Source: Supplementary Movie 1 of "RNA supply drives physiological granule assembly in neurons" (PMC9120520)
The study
The authors use cultured rat hippocampal and cortical neurons, and mouse brain sections, to ask what controls RNA granules, which are membraneless condensates of RNA and protein in the cytoplasm. They follow granules through DDX6, an RNA helicase found in P-bodies and other RNA granules.

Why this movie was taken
Fixed, stained cells cannot show how granules behave over time, so a living neuron was filmed without drug treatment. It is a rat hippocampal neuron, 11 days in culture, expressing GFP-DDX6 overnight after transient transfection. GFP reports where the DDX6 fusion protein is; the display is inverted, so darker means more signal. Left panel: the cell; right panel: the boxed region magnified. Green and red arrowheads were added by the authors to point out individual events. Spinning disk microscope, 63x objective, 36.5 °C. The clock shows hours:minutes and runs from 00:00 to 01:59; 238 frames, so about 30 s apart. Scale bar 10 µm.

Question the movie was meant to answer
How do individual GFP-DDX6 granules behave over time in a living neuron?

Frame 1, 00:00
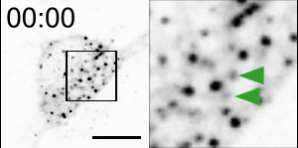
This neuron keeps part of its mRNA-regulating machinery in cytoplasmic condensates, and GFP-DDX6 shows where that machinery is concentrated. From other work, DDX6 is a helicase that partners with translational repressors and decapping factors. With RNA, they form a network of many weak contacts, held together without a membrane, in which mRNAs can be stored untranslated. Such granules can exchange molecules with the surrounding cytosol, gain or lose material, fuse, split or be carried along the cytoskeleton. The movie asks which of these occur in an undrugged cell.

At the start, DDX6 is already condensed into dozens of granules across the soma, above a weak dissolved pool that also faintly fills the emerging process. The sparsely dotted region on one side of the soma is probably the nucleus, which would confine the granules to the surrounding cytoplasm. The granules differ widely: some are round, dense and roughly 0.5–0.8 µm across, while others barely exceed the cytosol. An elongated row near the process base may be several granules touching, or one deformed body. The arrowheads mark two very faint sites between strong granules, perhaps small, young, dissolving or out-of-focus assemblies; one frame cannot distinguish these. Overexpressed DDX6 might itself promote condensation.

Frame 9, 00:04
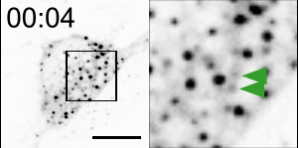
Over these four minutes the granules behave as soft, mobile bodies that meet and change shape, while most of the large ones persist. Near the soma edge, a small granule closes on a larger neighbour within a minute and the two make one pear-shaped body. They do not round up steadily: two lobes are clear again at 00:03, a single round body shows half a minute later, and by 00:04 a fainter spot lies at its flank. Touching granules, or one passing over the other, fit this at least as well as fusion.

The elongated row near the process base resolves into two compact granules, through separation of touching bodies or splitting of a stretched one.

The two marked assemblies stay faint, weakening slightly until 00:03, and move closer, from roughly 1.4 to 1.0 µm apart, without merging or growing. Most strong granules shift less than a micron and keep their neighbours, suggesting confinement in crowded cytoplasm rather than sustained motor transport, with part of the shift shared.

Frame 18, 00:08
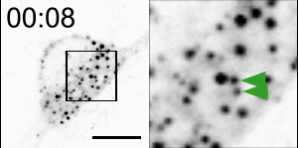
The neuron's nucleus comes into section during this interval, so much of the apparent gain and loss of granules probably reflects depth. Spots lying over the nucleus fall from about six to two, and the haze there drops by a third, as a clear disc opens inside a thin cytoplasmic rim.

The two marked assemblies strengthen on the same schedule: barely above the cytosol at 00:04, diffuse smudges by 00:05–00:06, then compact spots by 00:08, the upper one stronger. A smudge tightening into a spot is what a granule does on entering focus. These are distinct granules that had not dissolved, but nucleation, or recruitment of DDX6 from the dissolved pool, cannot be separated from the change in depth. The upper granule now abuts its larger neighbour without merging, about 0.95 µm centre to centre.

At the soma edge, the small granule of the pear-shaped body stands clear of its larger neighbour from 00:05 and both last to 00:08, so their contact was not lasting fusion. Toward the process base, a faint granule shows as the tail of a stronger one at 00:06 and is gone by 00:07, through fusion or overlap. Another strong granule, to the other side of the large one, fades by 00:08, most simply by leaving the plane.

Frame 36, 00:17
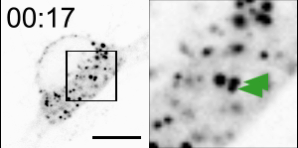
The two marked granules come together. They touch from about 00:11–00:12, and at 00:17 they form one two-lobed body, their centres having closed from about 0.8 to 0.5–0.6 µm. They strengthen only until about 00:11, while the nucleus is still coming into section, and then sit near the top of the display range, so growth by recruitment is not shown. The lobes have not rounded into one after five minutes of contact, so this is docking or early fusion. The granule material may be viscous, or its surface may resist mixing.

At 00:16 the pair also appears joined to the large neighbour, yet by 00:17 a gap has reopened. Contact at this resolution therefore need not lead to fusion.

Meanwhile several granules nearby, especially toward the lower soma edge, fade into broad smudges. Spreading as they fade suggests they are leaving the focal plane, but dissolution, or loss of material to other granules, is possible. Near the process base, granules crowd together and two now touch.

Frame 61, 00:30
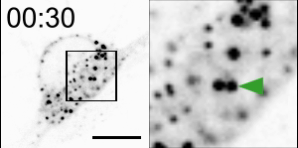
The two marked granules complete their fusion: two lobes are still distinct at 00:20, one body remains at 00:21, and it is round by 00:22 and stays single through 00:30. That persistence argues against one granule merely passing over the other. Rounding supports fluid-like material relaxing under surface tension, as described for fusing P-bodies in other cells (PMC4522596). The outline also shrinks from about 0.42 to 0.32 µm², roughly what two equal spheres would show on becoming one of the same volume, though strong granules saturate the display. Contact lasted about nine minutes before the lobes rounded up within roughly one and a half, so the slow step may have been joining the surfaces rather than flow.

The fused granule does not coalesce with its large neighbour. They touch, part slightly at 00:28 and touch again by 00:30, their centres 0.85–1.1 µm apart. Perhaps a surface layer resists merging, or a tether holds them, or they lie at different depths.

Toward the process base, an elongated, weaker granule becomes round and dense by 00:21 and remains so. Recruitment or fusion could explain this, but a smaller spot nearby sharpens too, so movement into focus is likely to contribute.

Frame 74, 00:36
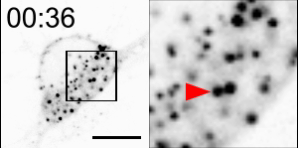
Granules in this interval mostly separate rather than merge. The round granule between the fused granule and the process base stays compact until about 00:32, widens by 00:34, draws out into a taper by 00:35, and at 00:36 is a smaller dense granule with a faint fragment beside it. This sequence suggests fission, perhaps from cytoskeletal pulling or flow overcoming surface tension. Parent and fragment together look weaker than the original, so some material may also have dispersed or left focus; two stacked granules sliding apart remain possible.

The fused granule and its large neighbour press together, with centres about 0.65 µm apart at 00:32, then pull back to 0.9–1.0 µm by 00:35 and are touching again at 00:36. Both lobes survive on their own sides, so this is reversible docking without full coalescence, although brief exchange of material cannot be excluded. The large neighbour, not the fused granule, is the one the arrowhead marks from 00:33.

At the process base, an outlying granule joins the cluster by about 00:32 while others spread apart. Granules near the lower soma edge strengthen, by recruitment or rising into focus.

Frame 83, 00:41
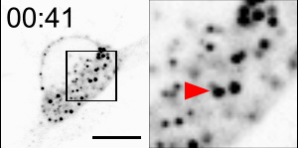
The granule that seemed to divide now draws its fragment back in, so the apparent fission was incomplete or was only a brief parting of touching granules. The fragment strengthens and closes from about 0.7 to 0.5 µm; a third faint spot joins them briefly at 00:39, and by 00:41 they form one two-lobed body. Fusion is possible, but the body has not rounded.

The fused granule and the newly marked large neighbour undock: they stay together until about 00:40, then a clear gap opens, with centres roughly 1.1 µm apart. Both remain compact, supporting reversible adhesion. A faint spot lies against the marked granule's other flank by 00:41 and may be a small granule arriving there.

A strong granule appears beside a weak one within about 30 seconds at 00:39, too abruptly for steady growth; it probably moved in from another depth or was carried there. Another granule, near the marked one, sharpens at 00:38 and blurs by 00:41, as expected for passage through focus. Two granules along the lower soma edge fade to smudges, by leaving focus or dissolving.

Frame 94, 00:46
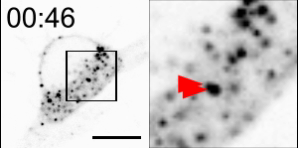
The marked granule, the former large neighbour, begins to divide, or two granules held in contact begin to part. Its outline grows from about 0.31 µm² at 00:40 to 0.41 at 00:43 while it stays nearly round, then it stretches by 00:44, pushes out a smaller lobe away from the fused granule at 00:45, and is an oval body again at 00:46. The material looks deformable, but no gap has opened, so fission is incomplete. Cytoskeletal pulling could stretch it against surface tension. The faint spot on that flank at 00:41 and the growth just after it make a newly docked granule equally plausible.

The fused granule loses most of its signal in about two minutes, from 00:43, without touching the marked one. Granules along the lower soma edge blur too, and the haze over the nucleus falls by half between about 00:37 and 00:46, so leaving the focal plane is more likely than dissolution.

The two-lobed body is compact at 00:42, stretches at 00:44, and by 00:46 is two granules about 0.7 µm apart. This weakens the earlier case for fusion and favours reversible contact. Granules at the process base also spread apart.

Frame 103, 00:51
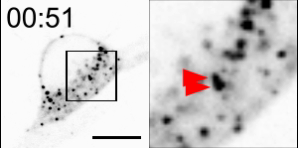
The marked granule stretches further toward fission but does not complete it. Its smaller lobe becomes distinct by 00:49, then the body swings by about half a right angle within 30 seconds at 00:50, with lobes about 0.6 µm apart and no gap. Turning as a unit means the lobes are still held together, by a neck of shared material or by adhesion; flow or cytoskeletal pulling may supply the force. The fused granule, its former partner, fades to almost nothing. The haze over the nucleus keeps falling and neighbours blur at the same time, so loss of focus is the simpler reading, though dissolution remains possible.

The nearby pair touches again and draws into one bent body by 00:49. By 00:51 it has become a rounded granule beside a lumpy bar. The changed partition suggests that material was shared and then divided, although three closely packed granules rearranging would look similar.

At the process base, one granule becomes larger and denser, while a faint spot near the soma edge sharpens within three minutes. Recruitment, fusion or rising into focus could explain either.

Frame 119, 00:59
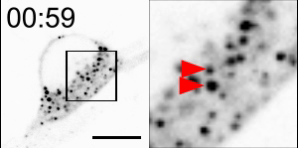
The marked granule completes an unequal separation, by fission or undocking: a smaller, weaker granule leaves a larger, round one. The lobes do not draw apart steadily. The body swings back and forth, and at 00:55 they pull together into one pear shape while a faint third piece peels off on another side, so surface tension or adhesion still opposed the split. At 00:57 the smaller lobe hangs on a narrow neck, with centres about 0.8 µm apart; a gap opens at 00:58 and widens to about 1.1 µm by 00:59. Necking fits a deformable condensate pulled apart, perhaps by cytoskeletal forces, which these frames do not show. Against simple fission, the larger granule ends with about the same outline, near 0.32 µm², as it had before the lobe appeared around 00:41, as expected if a small granule had attached and now leaves. The smaller one weakens just as the gap opens and partly recovers by 00:59, probably by moving through focus.

The nearby rounded granule and bar resolve into four granules by 00:55, arranged as two pairs, and stay mostly distinct. This weakens my earlier suggestion of shared material and favours rearrangement of closely packed granules.

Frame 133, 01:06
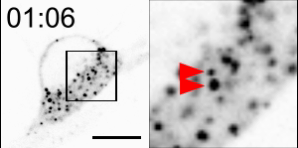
The marked granules stay separate after their split, which supports a completed division or undocking, but they do not disperse. Centres about 1.1 µm apart at 00:59 close slowly to about 0.9 µm by 01:06, with a narrow gap remaining. The smaller granule stays compact rather than dissolving, so a body this size can persist once detached. Their continued proximity suggests confinement in crowded cytoplasm or a shared tether, and leaves re-docking possible.

Other granules keep exchanging partners. Near the lower soma edge, two neighbouring spots become one elongated body by 01:01 and a compact granule afterwards, a probable fusion, although the weaker spot may have left focus. Toward the process base, a large granule draws in its pointed tail and rounds by 01:01, as surface tension would favour. The granule below it touches it, parts by 01:04, then becomes two weak pieces by 01:06, through fragmentation or defocus. The nearby touching pair turns and gains a tail without rounding, so contact there still falls short of clear fusion.

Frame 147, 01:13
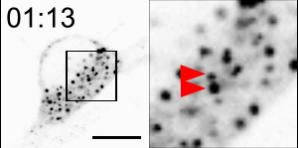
The marked granules re-dock, so their separation was real but not lasting. They part to about 1.15 µm at 01:07, close quickly to about 0.85 µm by 01:08, and touch by 01:10 at about 0.75 µm. Two lobes persist, and by 01:13 a slight constriction reappears with centres 0.8–0.9 µm apart. Contact without rounding again looks like adhesion more than coalescence, and it weakens the claim of fission around 00:59, since undocking would look the same.

The nearby touching pair also comes apart, with a clear gap by 01:08. One partner then gains a second lobe at 01:12–01:13, probably by docking with a faint neighbour; the other keeps its elongated, lumpy shape.

Along the lower soma edge, a weak granule beside a fainter spot becomes one dense granule by 01:08, through fusion, recruitment or rising into focus. Toward the process base, a large granule loosens and weakens progressively from about 01:08, with the steepest loss in the last minute, and is a broad smear by 01:13. Broadening as it fades suggests defocus, but loss of material is not excluded by the pace.

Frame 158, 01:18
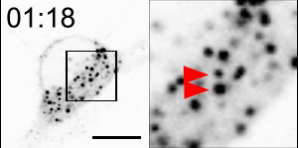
The marked granules undock again. Their centres stay about 0.8 µm apart until 01:15, then spread steadily to about 1.1 µm by 01:18, with a clear gap from 01:16. Both remain compact and round, and no stretched neck precedes the gap, so this looks like reversible adhesion rather than fission.

The neighbour that had just gained a second lobe behaves differently: it rounds into one granule by about 01:15 and stays round. That supports fusion under surface tension, although the faint lobe may have left focus. The lumpy granule beside it keeps two lobes, so contacts in the same cytoplasm have different outcomes.

Near the process base, a dense granule appears in the smeared region within about 30 seconds at 01:16, favouring return to focus or arrival over regrowth. Below the marked pair, a diffuse smudge tightens into a strong granule over about four minutes. Recruitment could do this, but rising into focus fits equally well. Granules along the lower soma edge weaken meanwhile, so any focal shift is not uniform.

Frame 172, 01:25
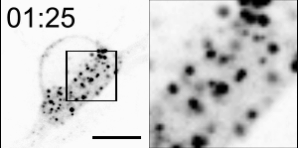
The marked granules drift back into contact without coalescing. Their centres close from about 1.1 to 0.75 µm, mostly within the first minute and again after 01:22, while the smaller swings around the flank of the larger. The smaller one also loses DDX6 from about 01:22 but stays compact. It may be shedding molecules to the cytosol or its larger partner, although slipping out of focus would also dim it. This third approach strengthens tethering or confinement over a clean, lasting fission.

The neighbour that rounded at 01:15 stretches by 01:21 and shows a faint tail at 01:22–01:23. A weak spot stands apart at 01:24, and by 01:25 the granule itself is much weaker. It may have shed a fragment, but the last drop is abrupt enough to suggest defocus. A faint granule meanwhile moves about 0.8 µm toward the granule beside it and docks.

The lumpy granule turns, compacts into an oval by 01:23, then shows two lobes again, so its parts stay joined without fully mixing. The granule below the marked pair becomes elongated, by docking or deformation.

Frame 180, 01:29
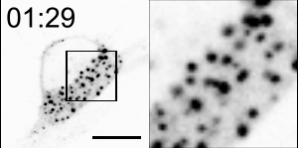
Granules in this interval build a chain and, elsewhere, round up, so contact again has two outcomes. The largest mid-cytoplasm granule, probably the larger of the marked two (identity is less certain now), keeps its smaller partner. By 01:27 a weaker granule lines up behind that partner, making a curved, beaded tail about 1.1 µm long. The beads stay visible, as expected for adhesion or a shared tether, although slow fusion could follow.

The granule below that had become elongated is round by 01:27 and stays so, consistent with relaxation under surface tension. Near the process base, two weak spots about 0.6 µm apart become one stronger granule between 01:28 and 01:29, a probable fusion. The lumpy granule compacts to an oval, then shows two lobes again, so its parts remain incompletely mixed.

In the last half minute, one granule fades near the outer soma edge while another sharpens beside the nucleus, suggesting movement through focus rather than dissolution and growth.

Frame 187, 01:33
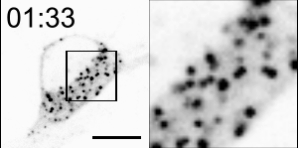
The granules swap partners again, and the chain's contact with the large granule proves loose. By 01:31 its two tail beads part, one moving toward a granule on the nuclear side. They rejoin as a short bar, which by 01:33 lies about 0.9 µm from the large granule and lines up with its other neighbours. This favours weak adhesion over slow fusion.

Two strong granules beside the nucleus hold about 1.1 µm apart until 01:31, close to 0.9 µm by 01:32, then abruptly become one elongated body with a strong and a weak lobe. Fusion may be starting, but the partner's sudden dimming suggests that it partly slid under its neighbour or out of focus.

Near the outer soma edge, a granule absorbs its faint shoulder by 01:31, then stretches into two strong lobes, so their material may not have fully mixed. The lumpy granule likewise stays two-lobed.

Another granule beside the nucleus blurs away by 01:30, more like defocus than dissolution.

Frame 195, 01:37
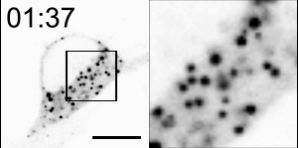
The granules beside the nucleus complete a probable fusion, while a two-lobed body nearby comes apart. In the nuclear-side pair, the strong and weak lobes exchange strength by 01:34; the weaker one shrinks to a shoulder, and one round granule remains from 01:36. Rounding strengthens the case for fusion, although one lobe slipping out of focus would look similar. Toward the process base, an oval body becomes round within about a minute by 01:37, while the weaker granule beside it fades roughly where it stood; it may have been absorbed or have left focus.

By contrast, the two-lobed body in mid-cytoplasm turns, weakens abruptly at 01:34 and resolves into two faint granules about 1 µm apart, suggesting undocking or fission with some loss of focus.

The large granule beside it, probably the larger of the marked two, stays dense until 01:35, then smears without any nearby granule gaining obviously from it. Several lower granules blur too while nuclear-side ones sharpen, so an uneven shift in depth is more likely than dissolution.

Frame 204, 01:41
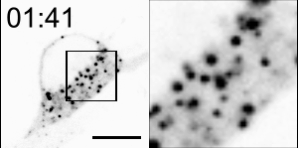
The large mid-cytoplasm granule regains its dense, compact form, so its earlier smearing was probably a change in depth. It is still diffuse at 01:38, sharpens at 01:39, softens at 01:40 and is strong again by 01:41. That back-and-forth, with no neighbour visibly feeding it, favours movement through focus over dissolution and regrowth. A small granule now touches its flank without merging.

Nearby contacts remain brief. Two nuclear-side granules touch at 01:38 and part within about 30 seconds. A touching pair below them separates from about 0.7 to 0.95 µm, one granule weakening while the other broadens; material transfer is possible, but so is an uneven focal shift.

At the lower soma edge, two strong granules close from about 1.6 to 1.05 µm without fusing. In the docked pair toward the outer edge, one partner blurs away by 01:40 while still offset from the other, which argues against fusion and leaves defocus or dissolution. Near the process base, faint satellites appear around a dense granule, through recruitment, shedding or rising into focus.

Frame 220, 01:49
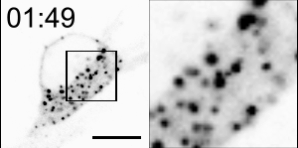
A dense granule assembles where there was only a faint smear beside the large mid-cytoplasm granule. Two weak patches draw into an elongated smear by 01:43, tighten at 01:44 and form a round, strong granule by 01:45 that persists. Fusion with recruitment of DDX6 fits; rising into focus could contribute, although the small bead next to it changes little.

The large granule itself gains a nuclear-side lobe at 01:44, which nearly merges by 01:48 and is set off by a constriction at 01:49. This could be budding or a docked granule. A neighbour beside it weakens only at the end, so obvious transfer into the lobe is unlikely.

Near the process base, a granule creeps toward the cluster, from about 1.65 to 1.35 µm by 01:47, then joins it within two minutes. The body is still irregular, so docking or early fusion is the safest reading. The two lower-edge granules drift back to about 1.6 µm, so their earlier approach was not the start of fusion.

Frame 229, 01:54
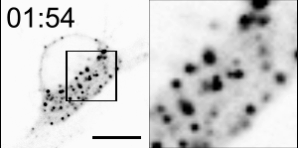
The lobe on the large mid-cytoplasm granule nearly escapes but is drawn back. Its centre moves from about 0.55 to 0.75 µm away by 01:50, when a faint bead also bridges it to the dense granule on its other side. By 01:52 the lobe and large granule form a pear shape that stays two-lobed, while the bead lines up with the other granule. Surface tension across a shared neck or adhesion could recapture the lobe, so budding remains incomplete.

On the nuclear side, two weak spots condense into one dense granule, staying smeared until 01:52 and then sharpening within a minute. Fusion with recruitment of DDX6 fits, but this speed also suits movement into focus.

Below, a dense granule's smaller neighbour fades without approaching, then the granule abruptly enlarges and stretches toward that side at 01:54. Late fusion is possible, though shape alone cannot exclude overlap in depth. Near the outer soma edge, one granule strengthens as its neighbour weakens; an uneven focal shift is as likely as material transfer.

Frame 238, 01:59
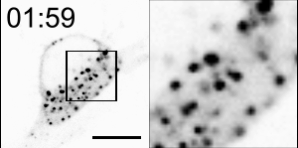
The large mid-cytoplasm granule loses its lobe and rounds up, as surface tension would favour. The lobe weakens from 01:55, and by 01:57 only a faint spot remains, about 0.7 µm away, so the lobe may have been mostly absorbed, shed as a remnant or gone out of focus. The neighbouring bead parts from its granule at 01:58, then forms a pear shape with it at 01:59, another reversible contact.

Below, the enlarged granule stays oval until 01:57, then shows two similar lobes. This weakens my suggestion of late fusion and favours overlapping granules, although fission is possible. Toward the process base, a weak granule stretches into a beaded streak by 01:57 and is only faint patches by 01:59, through fragmentation, dispersal or defocus.

Over two hours, this undrugged neuron keeps many DDX6 granules while individual ones repeatedly touch, part, deform and sometimes probably fuse, so the population looks dynamic rather than static.

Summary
This neuron holds DDX6 in many cytoplasmic granules above a weaker dissolved pool. From other work, such condensates are built from many weak RNA–protein contacts and can exchange molecules with the cytosol. The granule population persists for two hours while individual granules deform and change partners. Two faint marked granules sharpen from 00:04 to 00:08, touch by about 00:12 and round into one by 00:22. That fused granule docks reversibly with a large neighbour, undocks around 00:41 and fades from 00:43. The neighbour is then the marked granule: it stretches from 00:44, necks at 00:57 and is two granules from 00:58. These touch again by 01:10, part by 01:16 and return by 01:25. Elsewhere, probable fusions (01:36) accompany contacts that never round up. No granule clearly dissolves. The nucleus opens as a granule-free area between 00:04 and 00:11 and clears further from 00:37 to 00:51, with granules kept in the cytoplasm beside it, so the imaged depth or the nucleus shifted. The marked granules' early gain and the fused granule's fade fall in these same intervals and probably reflect depth.

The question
The movie answers this partly. Granules are dynamic: they move over short distances, touch, deform, sometimes fuse and sometimes separate. The best-supported fusion is the first marked pair, two-lobed until 00:20 and one round body from 00:22 to 00:30. The candidate fission, marked by the authors as splitting, is in a different granule: stretching at 00:44, neck at 00:57, gap at 00:58, two granules at 01:06. Its larger part ends about as big as before the lobe appeared, and the two re-dock, so attachment and undocking of a small granule remain equally possible. Growth and dissolution are not established, because granules also change depth and strong ones saturate the display. Molecular exchange is not measured, and one cell overexpressing DDX6 cannot give typical rates.

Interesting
First, contact and coalescence are separable: the first marked pair touched for about nine minutes, then rounded within about one and a half, whereas other pairs docked repeatedly without merging. A surface barrier or differing composition could explain this. I am moderately sure of the behaviour, not the cause. Two-colour imaging in fast 3D stacks, with FRAP of docked pairs, would test it.

Second, the granules separated at 00:58 stayed within roughly 1.2 µm and met again, suggesting a shared tether, such as RNA or cytoskeleton, or crowding. Confidence is low to moderate. Tracking them in 3D with labelled microtubules, actin or mRNA, before and after mild cytoskeletal disruption, would discriminate.

Third, a cluster sits where the process meets the soma, beside the nucleus, throughout the movie, though its members change and it looks smaller after about 00:50. It could be a trap in narrow cytoplasm or a staging site for transport. I am fairly sure of the cluster, unsure of its role. Photoactivating DDX6 there and following its destination would test this.

